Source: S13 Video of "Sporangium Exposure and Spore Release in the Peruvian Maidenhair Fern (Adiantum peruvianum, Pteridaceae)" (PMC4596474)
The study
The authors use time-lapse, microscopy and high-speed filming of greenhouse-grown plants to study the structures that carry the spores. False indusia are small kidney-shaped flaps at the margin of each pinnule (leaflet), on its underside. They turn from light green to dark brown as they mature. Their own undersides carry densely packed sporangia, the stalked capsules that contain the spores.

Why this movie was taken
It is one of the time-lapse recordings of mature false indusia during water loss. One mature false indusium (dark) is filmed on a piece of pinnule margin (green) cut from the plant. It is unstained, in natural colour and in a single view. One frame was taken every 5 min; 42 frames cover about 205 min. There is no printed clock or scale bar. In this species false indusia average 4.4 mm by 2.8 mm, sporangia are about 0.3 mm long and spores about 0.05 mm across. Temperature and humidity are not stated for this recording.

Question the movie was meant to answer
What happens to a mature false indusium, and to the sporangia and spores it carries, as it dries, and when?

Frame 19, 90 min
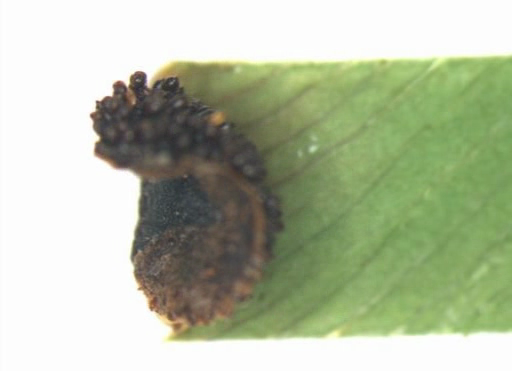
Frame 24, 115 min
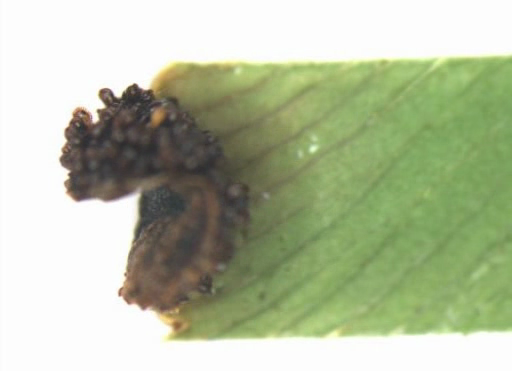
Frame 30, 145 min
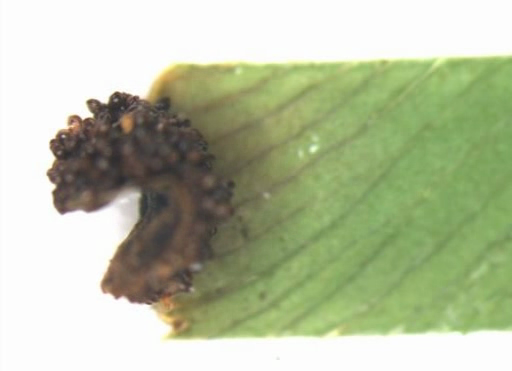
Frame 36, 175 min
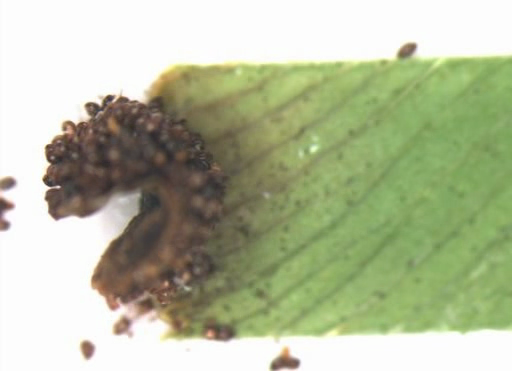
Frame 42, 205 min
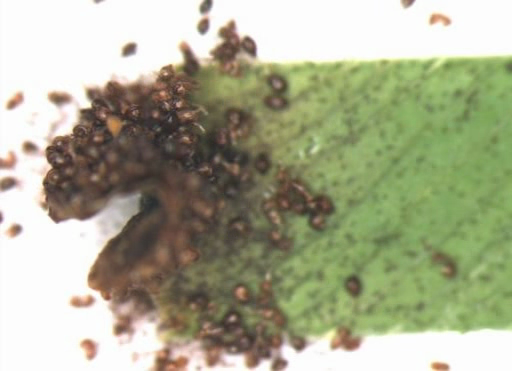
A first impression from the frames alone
Most of one end's sporangial bank leaves within a single 5-min interval. At 185 min the lagging rim carries a loosened, reddish, tangled bank of capsules. By 190 min that rim is largely bare brown flap and a heap of whole capsules lies beside it, while the leading arm keeps most of its bank. Each capsule drying to its own threshold would give scattered single losses. Loss of a whole bank looks more like an avalanche, in which one recoiling annulus strikes neighbours and triggers or dislodges them. A shared drying front, or a loose mass simply slipping off, are alternatives. The avalanche reading is inference, because no snap is resolved.

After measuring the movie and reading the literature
Fern spore capsules drop off in clumps
In one drying fern flap, spore capsules broke off whole and often in clumps, and in one of eleven five-minute steps about 48 capsules' worth appeared as landed, mostly as one heap beside an end where a tangle of capsules had come into view one frame before.

Fern sporangia are small catapults: a drying annulus bends back, cavitates and recoils, throwing the spores. In this movie many capsules are themselves shed. The first reader saw one end lose its bank within five minutes and proposed an avalanche. The test that would decide this, high-speed film of the bank, does not exist here, so the cause stays open.

The sudden loss is real, as one event in one specimen. In one of eleven intervals, 48 capsule-equivalents of new material appeared, against 20 expected from the neighbouring intervals or 10 from a smooth trend. Most formed one heap below the lagging end. The leaf and empty background did not move.

Two corrections are needed. No standing bank was visible at that rim before: only a few capsules protruded until 180 min, and the tangle came into view by 185 and was gone at 190. The 'bare flap' is the outer face of the flap; what remains beneath is hidden. Smaller clumped losses also occurred at 155, 185 and 195 min, the last involving the leading end.

The best reading is that crowded sporangia loosen into a tangled mass that then drops. The tangle before the drop is seen; broken stalks and pushing are inferred. The spore counts cut both ways. Far spores show no peak in the loss interval. Beside the lagging rim, though, spore deposition was high from 180 to 200 min, at 29 per 10,000 clear pixels in the loss interval against 27 before and 19 after. Firing at that end was active, so a purely passive slip is less likely, yet there is no spike of the kind a firing avalanche might leave. A shared drying front is also a serious rival: sporangia near the margin of a detached flap empty first (Fig 2C), and both ends shed in the same half hour. Curling was not the immediate trigger, since the edge moved under half a pixel.

None of three comparable time-lapses (S1, S2, S3) lost a bank. Dense packing alone is therefore not enough, and nothing here can be extended to the species.

The source paper reports from this same movie that whole sporangia detach, blames recoil, and suggests that fallen ones may still fire. Fallen capsules mostly stayed still here: 66 of 78 object-intervals were unchanged. Seven searches found no study of collective shedding in ferns. What is new is the timing and clump size of a reported event, of modest interest.

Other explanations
(a) Avalanche, one recoil triggering or dislodging neighbours: about 0.22. For: 48.1 units against 9.7-20.5 expected; clustered landing; raised local spore deposition at 180-200 min. Against: no spore spike in the loss interval; losses build over several intervals; 0 of 3 other time-lapses with packed sporangia lose a bank. Needs time-resolved firing and neighbour distances: not possible at one frame per 5 min. Only the narrower part, neighbours knocked loose by recoil, overlaps with the best reading.
(b) Shared drying front, sporangia reaching threshold together: about 0.2. For: losses at both ends and spore deposition rise in the same last 25-30 min; Fig 2C shows empty sporangia near the outer margin and full ones toward the connection line, and S2 shows browning that advances across the flap, so spatially ordered drying does occur. Against: does not by itself explain coherent clumps. It may act together with loosening; the two cannot be separated here.
(c) Squeezing by the curling flap as the immediate trigger: about 0.05. Edge moves only 0.3-0.4 px in the interval; earlier compression is not excluded.
(d) Air current, bump, focus change or splice: about 0.03. Leaf and controls do not move. Of 13 isolated landed objects followed across 190 min, 9 were unchanged; the other 4 changed in intensity but kept 78-94% of their pixels, which looks like new overlap, not transport. A puff moving only loose capsules is not fully excluded.

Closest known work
Nearest: PMC4596474 (opened), same movie. Same: whole sporangia detach, recoil blamed, later ejection from the ground suggested. New here: only the timing, the unequal clump sizes and the tangle seen before the drop, in one specimen. PMC12407044 (opened by keyword): review of fern dispersal that lists ejection of sporangia (citing Conant 1978 and Koller & Scheckler 1986, not opened) beside annulus catapults; nothing on bursts in the passages read. PMC8536709 (listing only): rust aeciospores press on neighbours in a packed cup; a fungus, driven by wetting. PMC3560248 (listing only): indehiscent fern sporangia, loosely related. Seven searches found no study of collective shedding or firing of fern sporangia; the fern catapult papers cited by the review did not appear in the searches.

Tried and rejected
Drift or splice: rejected. Flap squeezing at the moment of loss: not supported. Spore spike in the loss interval: not found far or near, but local deposition was raised throughout 180-200 min, which weakened my first reading that firing and loss are unrelated. General hopping of fallen capsules: weak, 12 of 78 object-intervals changed and about half of those kept most of their pixels. Possible S1 burst at frame 118: viewed, a diffuse change with no sporangial loss. First area mask included leaf shading and was replaced. Independence in time and space: not testable with overlapping capsules and 11 intervals.

